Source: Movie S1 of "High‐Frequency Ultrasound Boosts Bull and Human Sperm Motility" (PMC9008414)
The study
The authors place sperm in a small PDMS fluid chamber on a surface acoustic wave chip, where a pair of interdigital transducers sends high-frequency ultrasound into the fluid, and compare sperm swimming before and after exposure.

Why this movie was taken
It follows an individual sperm cell before, during and after exposure. The sperm are most likely thawed bull sperm, the main sample in the paper; the movie legend does not name the species. The view appears to be transmitted light in grey, with no fluorescent marker visible. It is a single panel, with red text naming the phase ("Pre Exposure", later "Post Exposure"). A blue dot and a red line are drawn on top, apparently marking a tracked cell and its path; the paper gives no colour key. Playback is in real time, with no printed clock. The related figure says ultrasound was applied at 4 s; its trajectory panel used 19.28 MHz, 2 W, 20 s, but the settings for this movie are not stated. Scale bar 50 µm.

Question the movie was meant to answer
Does the swimming of an individual sperm differ before and after ultrasound exposure, and if so how?

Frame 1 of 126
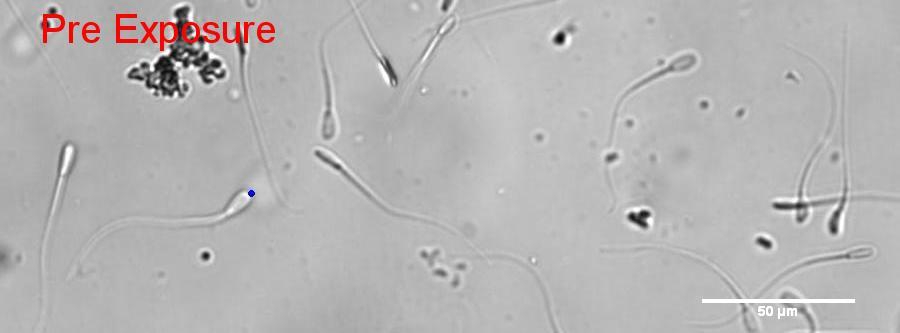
Each sperm is a self-propelled cell. Its flattened head carries the compacted nucleus, and the acrosome caps the front. Behind it, mitochondria wrap the midpiece, and the long flagellum does the pushing. In mammalian sperm, dynein motors burn ATP from glycolysis and mitochondria to slide axonemal microtubules past one another, and the anchored structure turns that sliding into travelling bends. Calcium, pH and cAMP-PKA signalling tune the beat, so waveform and swimming path report the cell's physiological state. The experiment asks whether ultrasound changes that output in one cell, either through its metabolism or signalling or simply by mechanically freeing or moving it.

Here, before exposure, the tracked cell, marked at the tip of its head, holds a curved flagellum and measures roughly 65 µm overall, a length that fits bull sperm. Some neighbours show broad paddle-shaped heads and others narrow ones, probably the same flat head seen face-on or edge-on. Most flagella are intact and gently bent, but a still frame cannot separate a beating tail from a resting one, so motility is unknown. The many neighbouring sperm and the loose particles will help distinguish active swimming from fluid drift, since drift should carry nearby objects together.

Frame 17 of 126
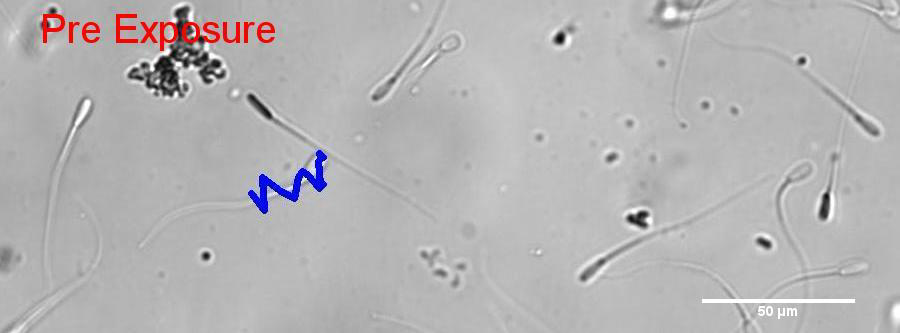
The tracked sperm is swimming under its own power: its flagellum switches bend direction repeatedly, and the head answers by swinging from side to side, drawing a zigzag. The swings span roughly 10 µm, against only about 26 µm of net advance, so much of the beat shows up as yaw. Over the last few frames the head sweeps sideways with little forward gain. A neighbour's tail now lies across its tip, so contact may be adding resistance, but a weak or poorly coordinated beat would look similar.

Loose particles stay put while sperm travel in different directions, which argues against bulk flow. The fastest neighbour crosses much of the view at a steady 17 µm per frame, others manage 8–10 µm, and one paddle-headed cell hardly moves, so motility varies widely before exposure, perhaps through differences in energy supply, membrane damage or surface attachment. Several heads alternate between broad and narrow, which supports the earlier flat-head reading and suggests rolling about the long axis.

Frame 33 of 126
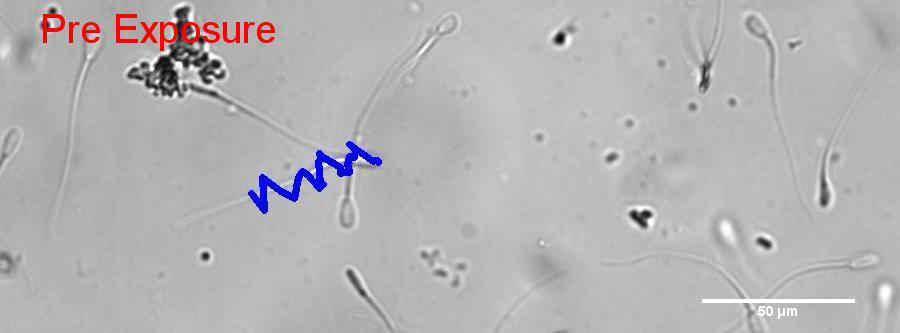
The tracked sperm keeps swimming slowly with the same side-to-side yaw, gaining about 19 µm compared with 26 µm over the previous interval. Its progress is uneven: it nearly stalls where its head meets a neighbour's tail and a second sperm crosses its path, then moves ahead again as that sperm's head clears. This recovery favours a temporary drag or contact effect over failure of the flagellar motor, although an irregular beat remains possible.

The crossing sperm travels over 40 µm without stopping, and another cell advances about 50 µm while its head repeatedly switches between edge-on, face-on and tilted views, strengthening the case for rolling about the long axis. A nearby sperm shows similar head changes but barely moves, so it is probably tethered to the surface and beating without progress. Loose particles still hold position, so these differences belong to the cells. This is the untreated baseline: active, but slow and heterogeneous.

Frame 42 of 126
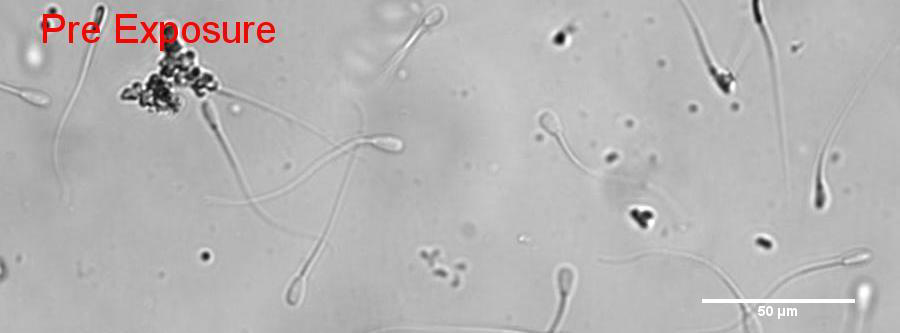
The tracked sperm is still turning much of its beat into side-to-side yaw, gaining only about 8 µm. Although the crossing sperm's head has moved on and only its tail still overlaps the tracked cell, speed has not recovered, so my earlier preference for contact drag looks too strong: a weak or inefficient beat now seems at least as likely. With its path line gone, this cell shows a face-on head and an intact, curved flagellum, so gross tail damage is not the obvious cause.

Two neighbours cover about 70 µm in the same time, one rising or sinking into focus as it swims, so their beat works well in this medium. A sperm with its head lodged in the debris clump keeps beating and rolling in place. In the last two frames the clump suddenly shifts and turns by about 5 µm, beginning before the fast swimmer approaching it arrives. At the same moment an out-of-focus head near the lower edge, almost still until then, starts sliding sideways at 2–4 µm per frame. Two distant objects moving together suggest that the fluid itself has begun to flow, although the label still reads pre-exposure; particles that stay put are probably stuck to the surface.

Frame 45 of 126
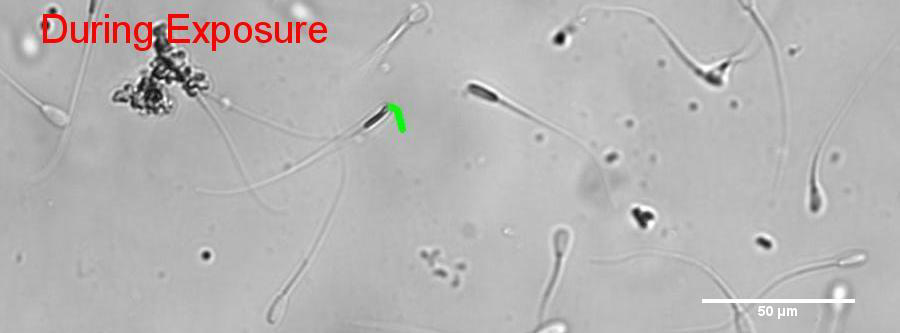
Ultrasound is now labelled as on, and the fluid around the tracked sperm is moving against it. The drift that began a frame or two before the label continues: the out-of-focus head near the lower edge slides about 3 µm per frame, a nearly still sperm attached near the upper edge slips about 3 µm, and the debris clump moves another few micrometres, all in the same general direction. Near the same edge, two flagella that hung side by side from one head region before exposure spread apart, one trailing out along the drift. Motion starting so close to switch-on suggests acoustic streaming. Isolated particles hold position, probably because they are stuck.

The tracked sperm shows no gain in propulsion. Its head swings about 11 µm, mostly sideways and a few micrometres backward, while turning from face-on to edge-on, consistent with a partial roll. Its flagellum stays intact and gently curved. Any effect on energy supply or calcium and cAMP signalling may take longer to alter the beat, so this swing cannot be credited to ultrasound.

One neighbour advances nearly 30 µm at a fairly even pace across the switch-on, partly with the drift, so the change of phase does not visibly interrupt its motor. The fast swimmer at the debris clump drives its head inside, opening a gap between lobes.

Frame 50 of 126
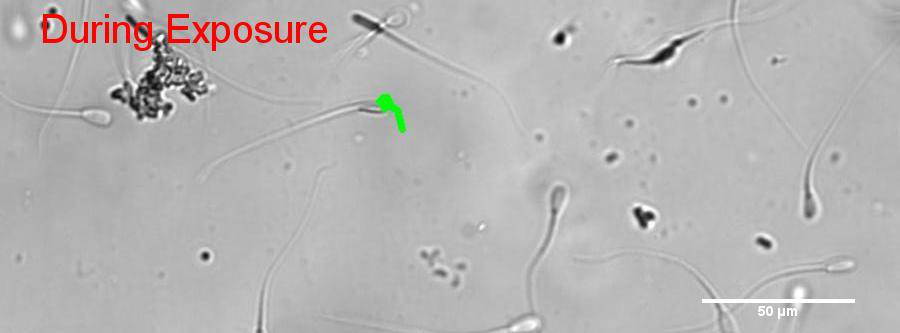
During exposure, the tracked sperm still beats without making headway: its tip stays within about 3 µm while its flagellum sweeps and its head changes from edge-on to face-on and back to tilted. The neighbour whose tail overlapped it has now swum clear, yet the cell has not sped up, which further weakens drag from that contact. It now also faces the drift that began at switch-on: the two-tailed pair near the upper edge is swept more than 15 µm toward the tracked cell's tail side, and the out-of-focus lower head about as far. Opposing flow, a weak beat or loose attachment of the head could each hold it here. No ultrasound benefit is visible yet.

A nearby sperm covers about 44 µm at 8–10 µm per frame, close to its pace at switch-on but partly carried by the drift, so its motor shows no marked response either. Below it, another cell advances about 15 µm across the drift while its head alternates between face-on and edge-on, as expected for rolling. One of the tails trailing from the debris clump has been drawn inward as the lobes close up, probably because its owner is pushing through.

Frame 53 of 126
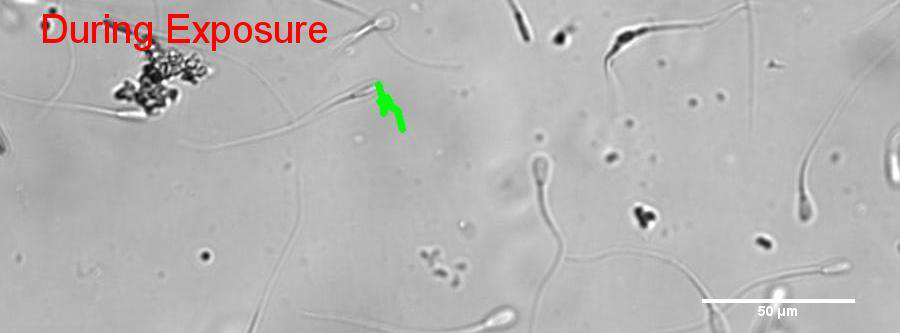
The tracked sperm is still converting its beat into yaw rather than travel: its tip stays put for most of the interval, then swings about 6 µm, largely across the body axis, as the flagellum changes its bend. One such swing matches its earlier behaviour, so it is not evidence of an ultrasound response.

The sperm near the centre advances about 11 µm while its head goes from face-on through edge-on and back to face-on, consistent with about half a roll. The fast neighbour leaves the view at roughly its previous pace, and another sperm swims up against the debris clump. These motors keep working during exposure.

The drift that began at switch-on continues: a lower sperm shifts about 8 µm tail-first, which ordinary forward beating would not explain, and the two-tailed pair near the upper edge is carried roughly 10 µm the same way. Two cells so far apart cannot share one neighbour's wake, so flow is the better explanation. Particles still hold position, but if they are stuck to the chamber surface they would miss such flow, so my earliest use of them as drift markers was too confident.

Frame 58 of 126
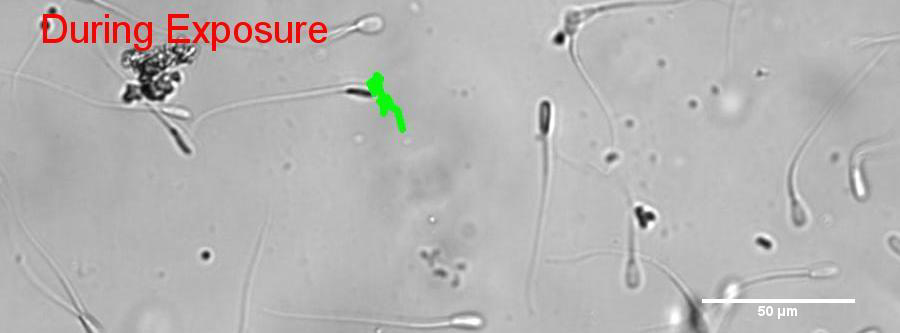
The tracked sperm still beats and rolls without gaining ground: its head alternates between edge-on and face-on, and its tip ends a few micrometres behind its most advanced point. The opposing drift is probably part of the reason. The lower sperm shifts roughly another 10 µm tail-first, the two-tailed pair near the upper edge travels at least as far, a cell at the far edge with its tail bent sharply back slides sideways, and others move slightly in the same direction. Because this movement set in around switch-on and has kept going, acoustic streaming is its likeliest cause, although no unexposed control is shown.

Strong motors still overcome these conditions. A newly arrived sperm covers about 90 µm at a nearly steady pace, passing particles that do not move, which fits particles stuck to the surface or lying at another depth. The central cell advances about 18 µm while rolling. A head has emerged below the debris clump, supporting the earlier idea that a sperm was pushing through.

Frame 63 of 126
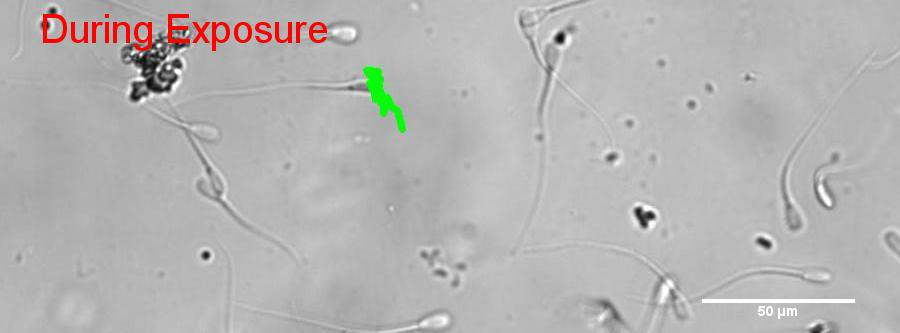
The tracked sperm is probably swimming hard enough to hold its place against a weak opposing flow, but not to advance. Its head rolls repeatedly between edge-on and face-on and its tip ends only about 2–3 µm away, while several neighbours shift 9–14 µm the same way, including the lower sperm, again tail-first. Net advance alone therefore understates the tracked cell's propulsion. Loose attachment is still possible, although repeated rolling argues against a firmly glued head. Near the upper edge, one curved flagellum of the drifting two-tailed pair straightens while its free end stays at a fixed particle, as if caught there.

Stronger swimmers make headway. A newly arrived sperm covers nearly 60 µm in three frames, close to the fastest pace seen before exposure, then meets one of two cells leaving the debris clump, which have advanced roughly 11–14 µm. The central cell gains nearly 20 µm while rolling. Ultrasound has not stopped these motors, but no boost is evident.

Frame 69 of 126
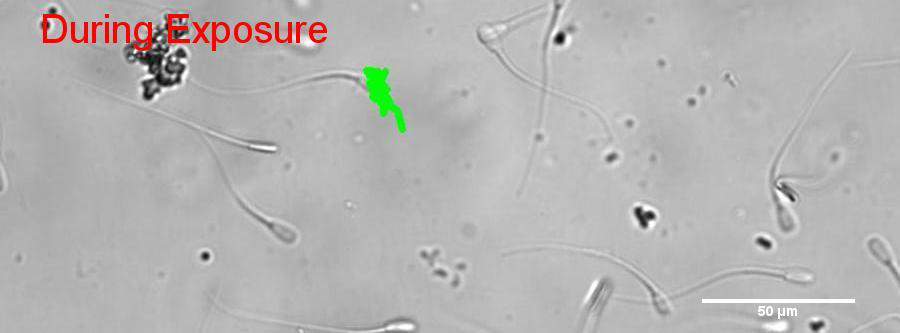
The tracked sperm's flagellar motor is still working, but its thrust yields little travel: the tail changes its bend repeatedly while the head holds station, its exact tip hidden by the path overlay. The opposing drift persists. Several neighbours shift about 6–13 µm the same way, and one upright head near the lower edge slides sideways about 20 µm at an even rate. The two-tailed pair near the upper edge is pulled further along while the end of one tail stays by the same particle, supporting the idea that it is caught there.

Other motors make headway. The fast swimmer passes both cells from the clump and leaves the view at nearly its earlier pace, so the encounter did not stop it. Those two advance about 20 and 29 µm against the drift while rolling, faster than before. Escape from the debris probably explains much of this, although an ultrasound effect cannot be excluded. The central cell gains about 18 µm, showing no boost, and the clump again shifts a few micrometres amid this traffic.

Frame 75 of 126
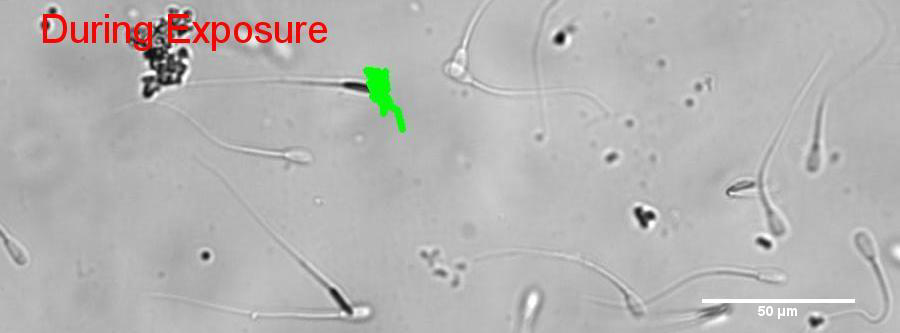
The tracked sperm's motor is active but may now be losing ground. Its flagellum keeps changing bend, and when the head turns edge-on at the start and again at the end, more of it shows behind the path overlay, a backward slip of perhaps 3–4 µm. Drift probably contributes: the lower sperm moves about 14 µm tail-first, two others 8–9 µm, and the upright head slides about 22 µm sideways.

Healthy propulsion outruns this. A newly arrived sperm covers about 50 µm in two frames. Of the two sperm from the clump, the lower advances about 30 µm, reaching the drifting cell's head, while the upper manages only about 11 µm as its head keeps switching between face-on and edge-on. Their unequal progress argues against a uniform ultrasound boost.

The supposedly caught tail of the two-tailed pair has lifted about 10 µm off its particle, so it either came free or was only lying nearby. Both flagella still meet at one head region, as they did before exposure, possibly because two sperm adhere there.

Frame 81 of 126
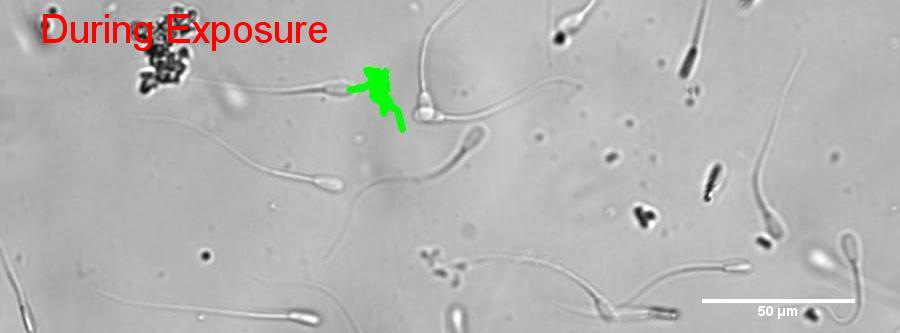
The tracked sperm is now clearly losing ground: its thrust no longer balances the opposing flow. After one roll from edge-on to face-on, its head stays face-on in every frame and the cell slips back tail-first, exposing a new backward spur of roughly 6 µm in its path. The sperm whose tail is bent sharply back at the midpiece, now folded so tightly that little of it shows, turns as it is carried about 9 µm the same way; a cell folded like this is unlikely to be propelling itself, which supports passive drift. Several neighbours shift 9–16 µm, so the tracked cell's smaller slip suggests some remaining thrust, or slower flow at its depth.

Vigorous motors still prevail. A newcomer advances about 17 µm per frame with a component against the drift, and another cell crosses a nearly stationary, probably attached sperm without being deflected. The upper sperm from the clump gains about 15 µm while rolling. Near the upper edge, the two flagella move with one shared head, strengthening the case for two adhering sperm or a double-tailed cell. No general ultrasound boost is visible.

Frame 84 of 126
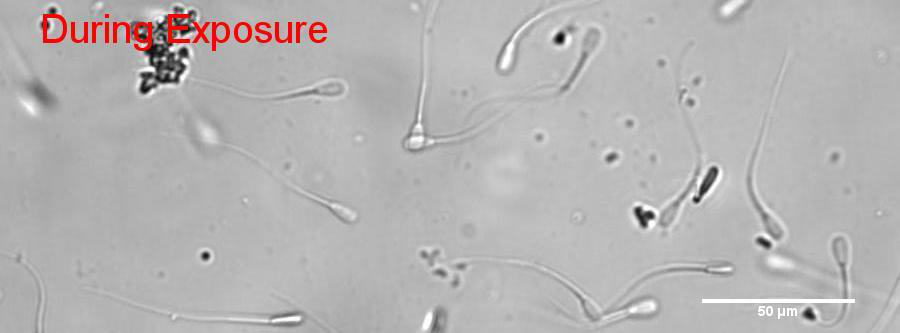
The tracked sperm now roughly holds its ground: its tip changes by less than about 2 µm while several neighbours drift about 6–7 µm toward its tail. My statement that thrust no longer balances the flow therefore does not hold throughout. With the path line gone, its head remains face-on, and the flagellum changes from nearly straight to clearly bent behind the midpiece, so some bending continues without evident travel. Its tail end now lies against the debris clump, so a snag there, rather than stronger thrust, may be stopping the slip.

Nearby, one sperm swims at a steady 16–17 µm per frame across a flagellum of the two-tailed object without slowing, and another descends about 50 µm while its head turns from edge-on to face-on. The two-tailed object shifts about 10 µm; each flagellum joins through its own tapered base, favouring two adhering sperm over a double-tailed cell. Late in exposure, strong and weak swimmers still coexist, with no shared boost.

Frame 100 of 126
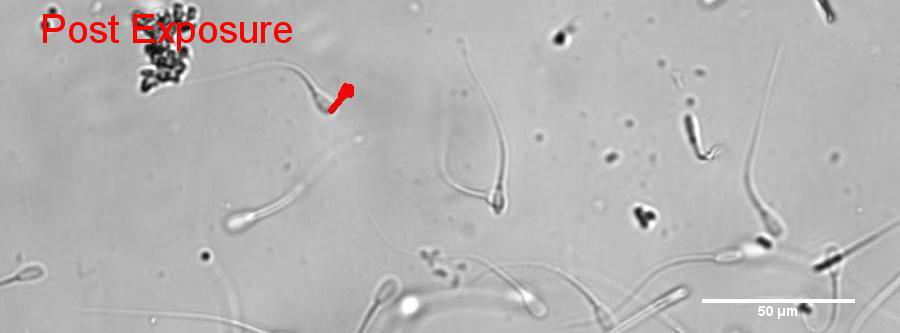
When ultrasound stops, the opposing flow stops too, but the tracked sperm does not swim off: its flagellum falls still. The tail was bending up to the last exposed frame, yet from switch-off until just before the end of this interval it lies nearly straight in every frame, while the head stays within a micrometre or two and turns only slowly from face-on to edge-on. Neighbours' tails keep changing shape in the same frames, so the sampling is unlikely to be hiding a full beat. The motor has probably paused, perhaps through low ATP, altered calcium or restraint of the tail end at the debris clump; the frames cannot say which. The pause ends abruptly: a deep bend runs along the flagellum and swings the head about 7 µm sideways and backward. That is within its earlier range, so no boost is shown.

The lower sperm, which had been drifting tail-first, now keeps its place, and the folded-tail sperm slows from about 2 to 0.3 µm per frame while its tail opens into a short hook. The two-tailed object, apparently carried by the flow before, moves about 35 µm head-first as its flagella fold behind it. Drift that began and ended so close to the exposure was therefore probably acoustic streaming.

A rolling cell below gains about 70 µm at a fairly even pace, perhaps helped by the lost headwind.

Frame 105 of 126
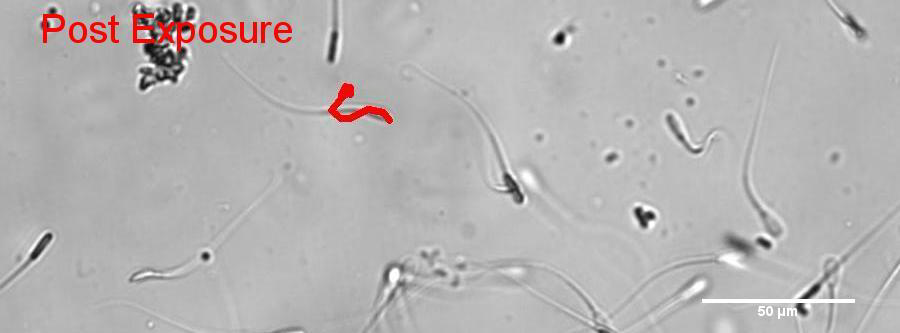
The tracked sperm's motor has restarted after its pause and is now converting its beat into forward travel. Its tip gains about 19 µm in five frames, some 4 µm per frame against roughly 1–1.6 before exposure, and the swings narrow to a few micrometres. The flagellum bends in every frame and the head stays slender, while the tail end slides off the debris clump and ends well clear of it.

The advance starts while the tail still reaches the clump, so a firm snag is unlikely, though release of a loose one could help. Passive flow is a poor explanation: a rolling neighbour covers nearly 40 µm roughly the opposite way. A stronger or better coordinated beat is therefore plausible, perhaps through altered energy supply or calcium signalling, but this short run cannot separate that from recovery after a spontaneous pause, release or lost headwind.

Neighbours respond unequally. A sperm with its head beside a particle stays motionless. The folded-tail sperm, its flagellum now a sharp hook, flicks it repeatedly and gains about 6 µm head-first, roughly the tracked cell's own pace before exposure.

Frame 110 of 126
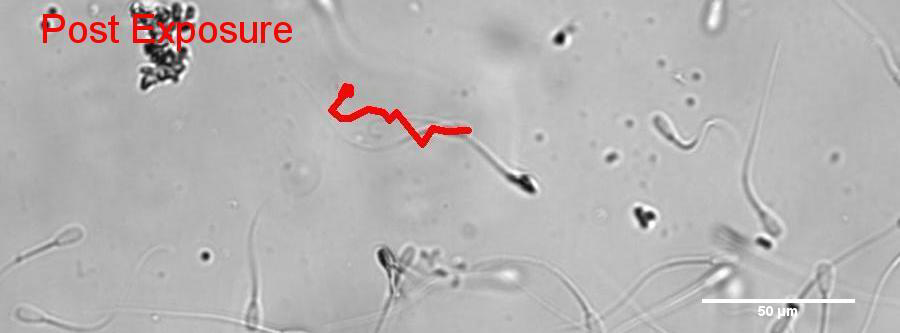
The tracked sperm keeps up the forward propulsion it showed after exposure: its tip gains about 26 µm in five frames, roughly 5 µm per frame against 1–1.6 before. The tail is now well clear of the clump, so ongoing release from a snag cannot explain the sustained pace. The earlier narrowing of the swings did not last: the path includes a zigzag about 10 µm wide, so the beat still produces strong yaw but now also net travel. The largest jump comes as a fast sperm crosses its flagellum, so a push or wake may have added to it, yet advance continues at about 4–8 µm per frame once that cell has passed.

Neighbours swim in quite different directions, the crosser at about 16 µm per frame, which argues against flow. A more effective beat, perhaps through altered ATP supply or calcium signalling, gains support, although lost headwind or spontaneous change remains possible. The hook-tailed sperm keeps creeping, about 4 µm in the same time, and the stationary sperm has not moved.

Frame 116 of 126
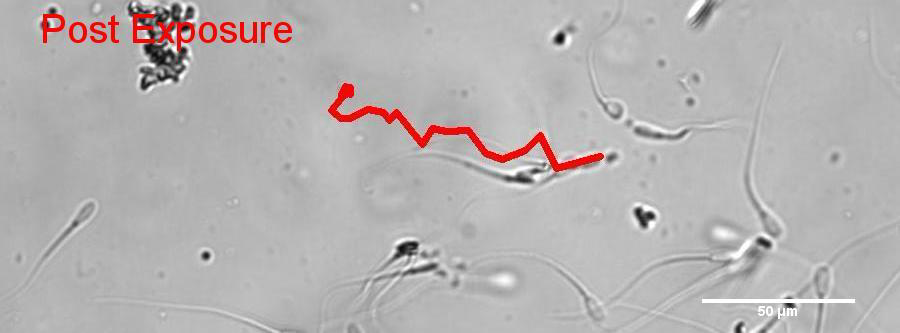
The tracked sperm is swimming more effectively still: its tip advances about 44 µm in six frames, roughly 7 µm per frame against about 5 just after its restart and 1–1.6 before exposure. The head still zigzags by about 10 µm, so the flagellum has kept its strong yaw while generating far more thrust. The last and longest step, about 15 µm, comes as the cell clears the two-tailed pair, now nearly stationary, and other flagella overlap it, so its tip is less certain there. Leaving that step out still gives about 6 µm per frame. In some frames the pair shows two separate heads side by side, strong support for two adhering sperm.

This sustained gain, well away from the clump, makes a lasting change in the beat more plausible, perhaps through ATP supply or calcium signalling. The movie cannot measure either, and spontaneous recovery remains possible.

Neighbours do not share the gain. The hook-tailed sperm alternately straightens and re-hooks its tail while creeping about 8 µm head-first, so its motor works but propels only slowly. Another cell rolls while gaining only about 10 µm.

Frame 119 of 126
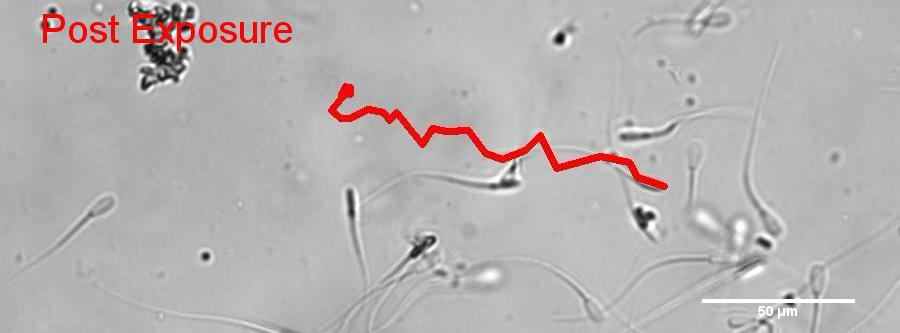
The tracked sperm's flagellar motor keeps up its improved output: the tip advances about 23 µm in three frames, 7–8 µm per frame, so the earlier gain is now holding rather than clearly climbing. The swings narrow to about 4 µm, so more of the beat becomes travel, although three points cannot establish a steadier waveform.

The middle step slows to about 6 µm as a sperm crosses the tracked head, descending at roughly 16 µm per frame; brief obstruction is likely, though overlap makes the tip less certain there. The tracked cell then moves off on its own line at nearly 10 µm per frame, which argues against towing.

A newcomer covers about 40 µm on a different heading, against common flow. The hook-tailed sperm's bend deepens and then relaxes as it creeps about 5 µm. Of the two dark-headed groups, the adhering pair slips a few micrometres and pivots as its two flagella pull in different directions, and the cluster by the particles beats nearly in place. Post-exposure performance thus remains cell-specific, and the frames still cannot distinguish a direct ultrasound effect from spontaneous recovery.

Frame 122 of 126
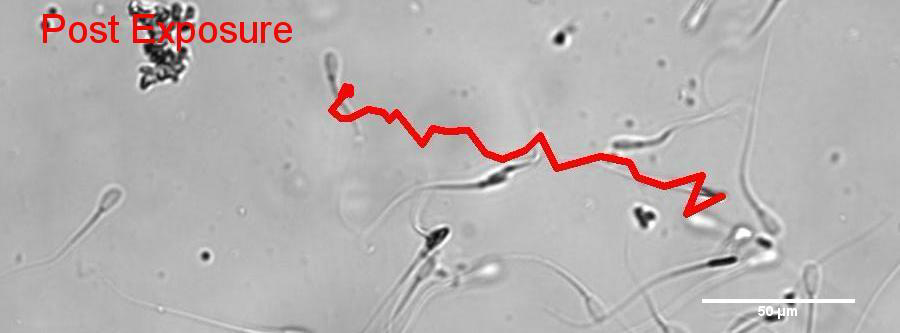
The tracked sperm still swims well, but it now turns more of its beat into yaw. Its tip covers about 40 µm of zigzag for 19 µm of net advance, roughly 6 µm per frame, slightly below the last interval but well above baseline. One swing carries the head about 14 µm, mostly sideways and a few micrometres backward, then the cell recovers. The narrowing noted earlier was therefore not a steadier waveform. The flagellum curves with the swing, suggesting an active bend. Calcium-driven hyperactivation can produce such asymmetric bends in mammalian sperm, but one swing is weak evidence, and a sperm passing close by at about 20 µm per frame could have nudged the head.

Another neighbour rolls while advancing about 15 µm per frame on a different course, so common flow remains unlikely. The hook-tailed sperm bends sharply and relaxes while creeping about 4 µm. At the dark-headed cluster by the particles, a thin filament, probably a flagellum, goes from straight to hooked while the heads gain only a few micrometres: active motors with constrained thrust.

